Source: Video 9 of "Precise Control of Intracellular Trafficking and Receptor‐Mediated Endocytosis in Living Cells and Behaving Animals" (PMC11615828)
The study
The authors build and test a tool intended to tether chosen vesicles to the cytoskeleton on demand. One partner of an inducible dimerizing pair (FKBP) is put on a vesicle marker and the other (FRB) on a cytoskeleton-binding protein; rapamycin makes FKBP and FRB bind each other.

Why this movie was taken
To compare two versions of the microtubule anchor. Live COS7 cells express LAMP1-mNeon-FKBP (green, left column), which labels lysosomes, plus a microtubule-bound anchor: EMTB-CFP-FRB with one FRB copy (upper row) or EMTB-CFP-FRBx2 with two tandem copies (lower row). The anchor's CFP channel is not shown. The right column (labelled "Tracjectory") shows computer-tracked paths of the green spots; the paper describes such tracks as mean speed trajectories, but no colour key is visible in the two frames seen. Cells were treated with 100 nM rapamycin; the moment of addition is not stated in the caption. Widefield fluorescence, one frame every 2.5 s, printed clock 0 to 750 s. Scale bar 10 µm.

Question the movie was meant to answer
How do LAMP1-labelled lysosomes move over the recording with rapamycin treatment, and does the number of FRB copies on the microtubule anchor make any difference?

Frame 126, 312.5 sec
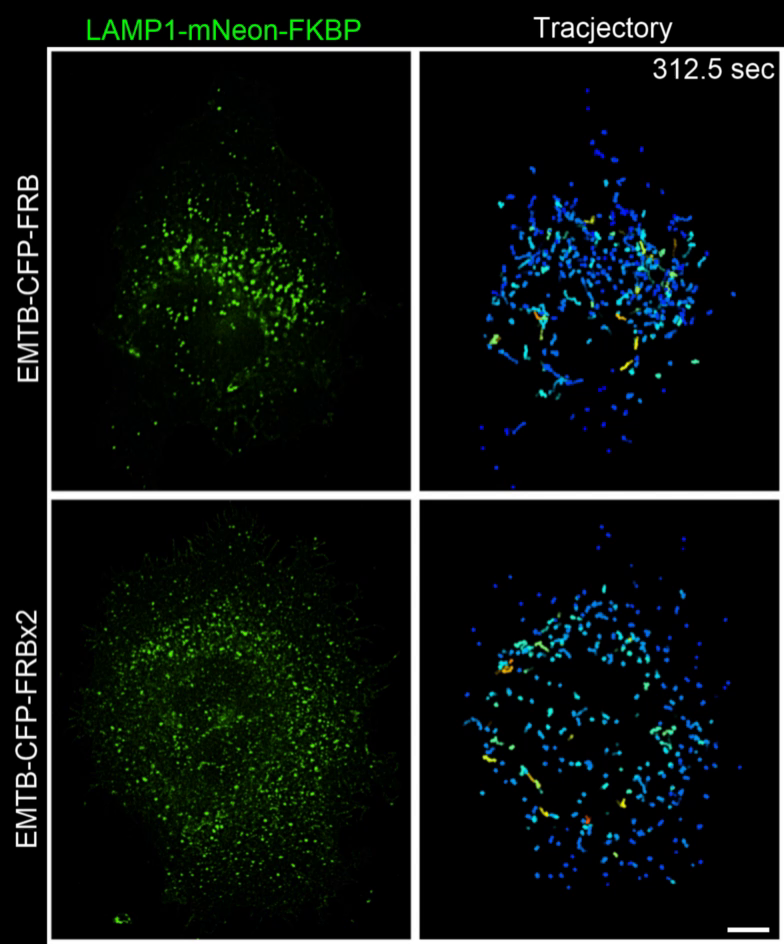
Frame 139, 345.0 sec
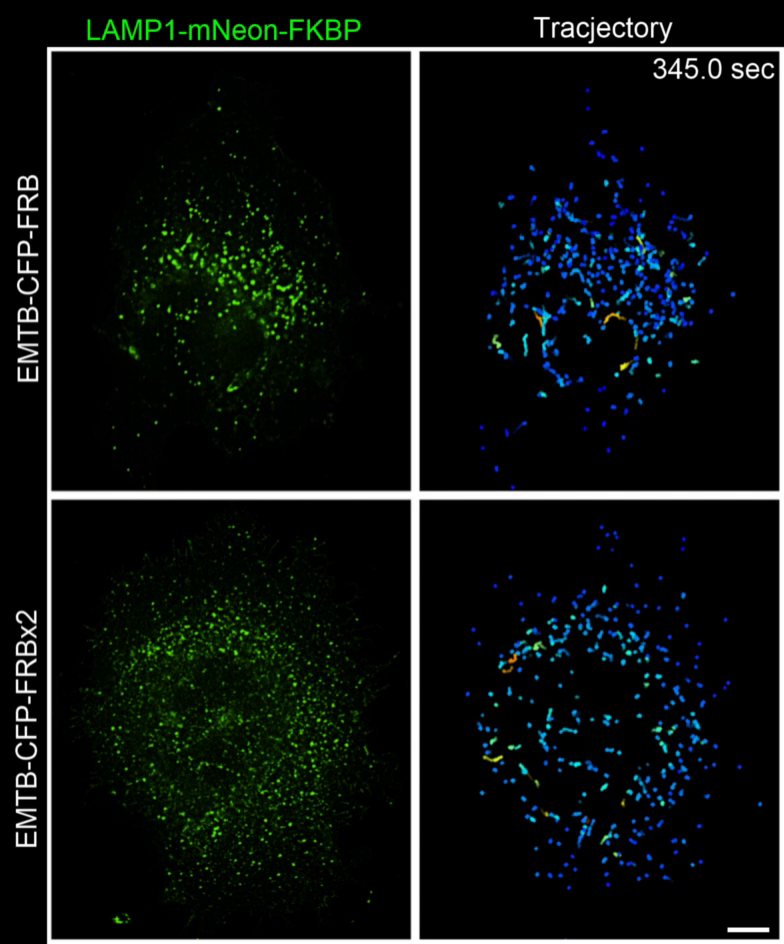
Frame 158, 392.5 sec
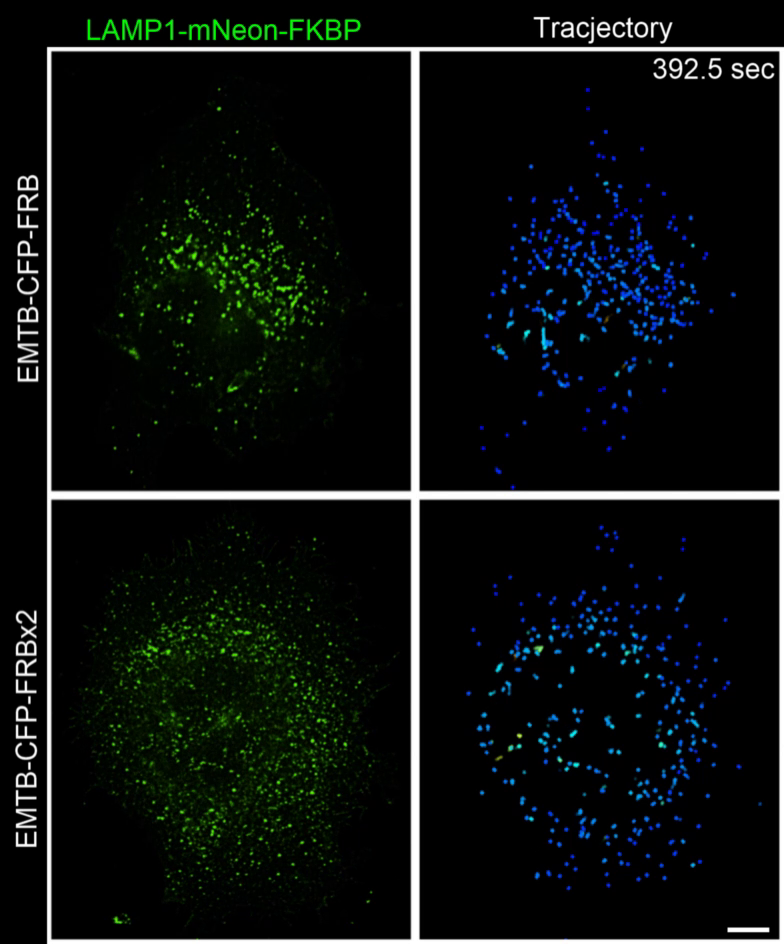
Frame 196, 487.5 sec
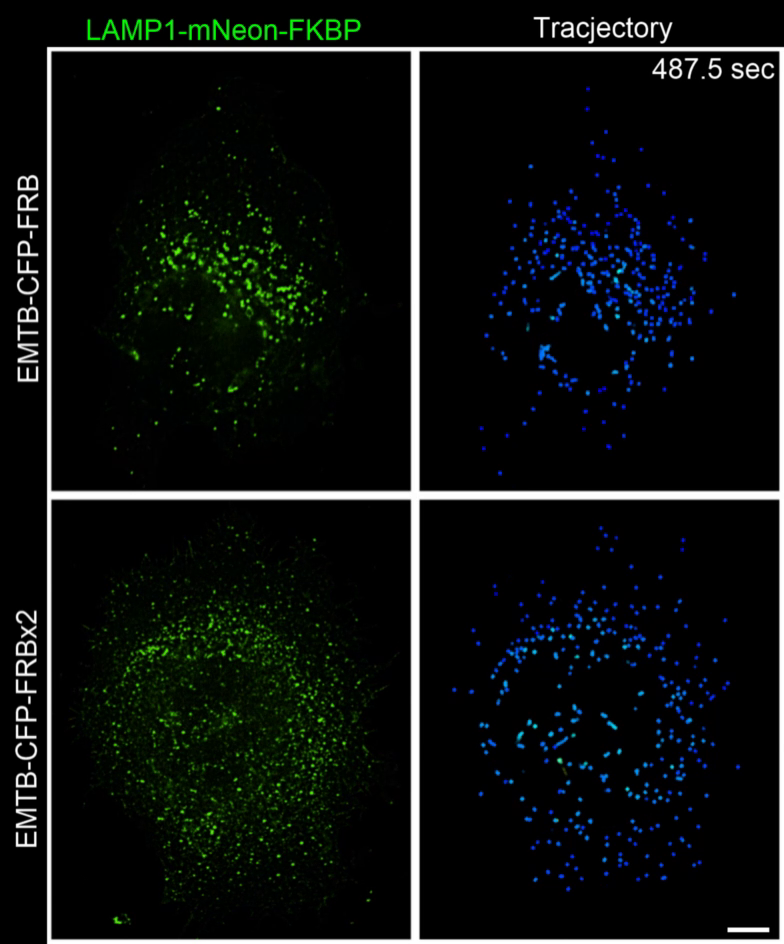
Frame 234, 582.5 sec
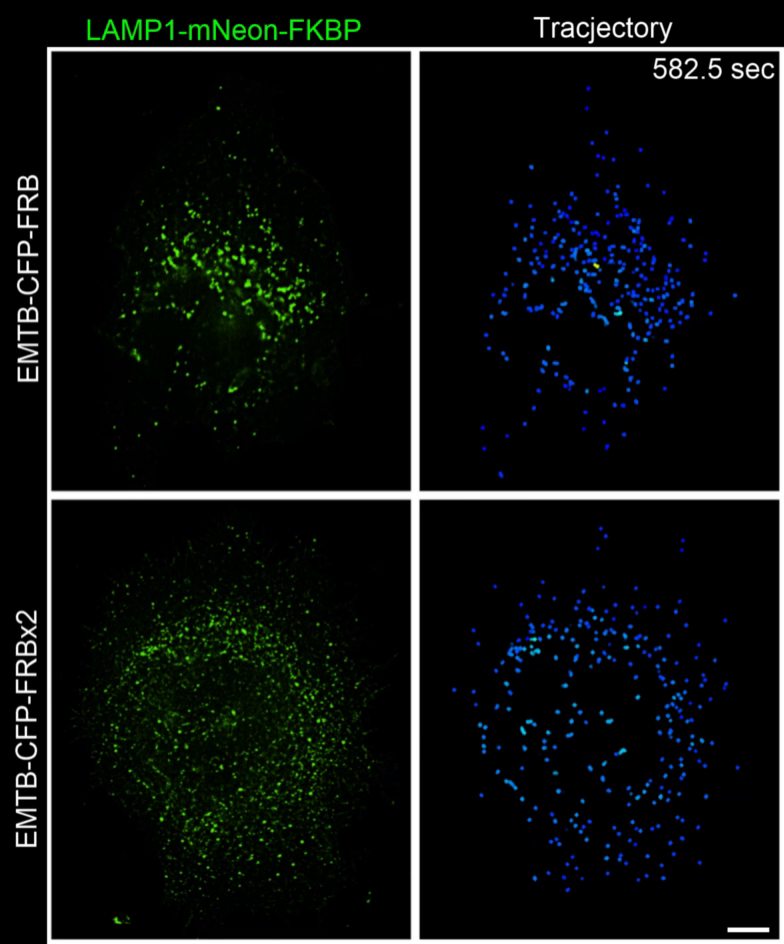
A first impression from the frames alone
Lysosomes that escape or resist tethering sit almost only around or over the nucleus. Frames: after rapamycin, nearly every path longer than a dot in the single-FRB cell lies on or beside the dim, probably nuclear area. These are the arc along its edge (300-330 s), the creep on one flank (about 365-440 s), a short segment on the other flank (about 520 s), the two converging paths (575-650 s) and the last runner (712-750 s). In the FRBx2 cell the last mid-speed tracks likewise lie inside the ring, while the outer ones are uniformly slow. Lysosomes in the outer cytoplasm and at the outer side of the cluster stay as dots. Inference: tethering may depend on location. The microtubules over and beside the nucleus may carry less EMTB, some lysosomes there may lie out of reach of a decorated microtubule, or movement of the nucleus may carry them. Outermost lysosomes were already slow at baseline, so the relevant comparison is with mid-distance ones, which were mobile before and are now held. The background does not mention any spatial limit of the tether.

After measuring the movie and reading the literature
Lysosomes near the nucleus are held less firmly
When a drug ties lysosomes to microtubules, those lying over the nucleus keep a larger share of their earlier movement than those 5 to 15 micrometres away in 3 of the 4 cells measured (both cells of this movie and one of two others), but why is untested.

What cannot be settled comes first: the anchor channel, a nuclear label and depth are absent from this movie, so the cause of the pattern is untested. The nuclear outlines are mine, from dim areas.

What is seen: rapamycin stills lysosomes in both cells (median step speed about 0.041 to 0.016 µm/s, and 0.037 to 0.021). Each region was compared with its own baseline. Lysosomes over the nucleus retain more: 0.49 against 0.24-0.32 at 5-15 µm in the single-FRB cell, 0.79 against 0.36-0.43 in the FRBx2 cell. The contrast, 1.73 and 2.03, survives shifting the outline by 2 µm. In the single-FRB cell 32 of 72 nuclear tracks still make a late movement against 28 of 292 farther out; in FRBx2, 119 of 228 against 351 of 1,305. The second count shows that 'almost only' is too strong.

Elsewhere: S18 shows the normalised excess (1.61 for LAMP1, 1.69 for Rab7a on the same cell), but its absolute residual is only 1.2-fold higher. The S4 cell does not show it (0.84 [0.63-1.21]), though it is coarse. That makes 3 of 4 rapamycin cells. The no-dimeriser cell in S5 is flat.

Drift, outline choice, a few busy tracks and coherent nuclear motion do not explain it. Linking error among dim FRBx2 puncta may contribute: the brightest class there shows no excess.

Cause, inferred: microtubule-independent motion is a likely contributor. One nocodazole cell, with no tether, moves 1.18 times more within 5 µm of the nucleus than at 5-15 µm, and the single-FRB nuclear group lost as much absolute movement as its neighbours. But 1.18 is less than the 1.5-2 of S9, and directed creep persists in the single-FRB cell, which leaves room for escape from a sparse anchor. EMTB filaments are sparser in focus over nuclei in 2 of 2 cells measured, yet one of those is the S4 cell with no excess, and total EMTB in the other peaks over the nucleus.

The authors report incomplete arrest and residual free motion and show the uneven residue in Figure S9a without comment. PMC9035719 reports regional transport differences without a tether, in the opposite direction. What is new is a modest spatial detail, in few cells. The decisive test is region-normalised residual speed in the authors' 25 S9 cells with EMTB z-stacks.

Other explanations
Sparse or unreachable anchor over the nucleus (first reader's reading; about 35%). For: fine EMTB filament contrast over the nuclear centre is 2.2 against 5.8 at 5-10 µm in the S4 LAMP1 cell, and 2.5 against 5.9 at 2.5-5 µm in S5 (2 of 2 cells measured); directed runs persist; FRBx2 loss is smaller at the nucleus. Against: the S4 cell with sparse EMTB shows no excess (0.84); in S5 total EMTB is highest over the nucleus (69.5), so low contrast may be focus; equal absolute loss in the single-FRB cell; S18 holds nuclear lysosomes nearly as still as others. EMTB is not shown in S9.

Nuclear movement carrying lysosomes (about 10%). Against: neighbour direction cosine 0.13 and 0.09; neighbour subtraction leaves the 40-s median (0.437 to 0.429; 0.336 to 0.363 µm). For: cosine in the nuclear group is the highest of the regions after drug, and a local contribution to the two converging paths is possible.

Localisation or linking error of dim puncta (about 15% as main cause). Against: displacement rises with lag; single-FRB spot brightness is similar across near regions. For: FRBx2 nuclear puncta have the larger 2.5-s displacement after drug (0.0057 against 0.0021-0.0033 µm²), they are dimmer than those at 5-15 µm (29 against 34-35), brightness-class ratios are irregular and the brightest FRBx2 class shows no excess over the nucleus (0.26 against 0.26-0.28).

Slow capture: nuclear lysosomes settle later but then plateau.

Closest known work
PMC11615828 (source; passages and Figures 1, S9, S10 opened): same incomplete arrest and residual free motion; no spatial map.
PMC9035719 (opened at passages), nearest other paper: position-dependent transport of endocytic cargo, periphery faster than perinuclear region, difference removed by microtubule disruption. Same: mobility depends on distance from the nucleus. Differs: no tether, opposite gradient; my one nocodazole cell kept a mild nuclear excess.
PMC12864862 and PMC8316374 (abstracts from search only): perinuclear lysosomes less mobile; SNX19 tethers endolysosomes to ER.
Left as new: region-normalised residual mobility under an inducible microtubule tether, higher over the nucleus in 3 of 4 cells. Six searches found no report of it; this is a limited search.

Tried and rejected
Stage drift: sampled cumulative median under 1 px. Outline placement: ratios stable to 2 µm shifts. A few tracks dominating: share falls from 54% to 44% without the top three (single-FRB), 18% to 17% (FRBx2). Coherent nuclear motion: neighbour subtraction does not remove the excess. Pure localisation noise: displacement rises with lag, but linking error in FRBx2 is not excluded. No-drug time drift: S5 ratios 0.86-1.02. S6: no recognisable nucleus. S4: 0.5 µm/px, 33 or fewer post tracks in each bin within 5 µm; it did not support the excess. Not run: EMTB in S9, nuclear label, z-stack (absent from the data).

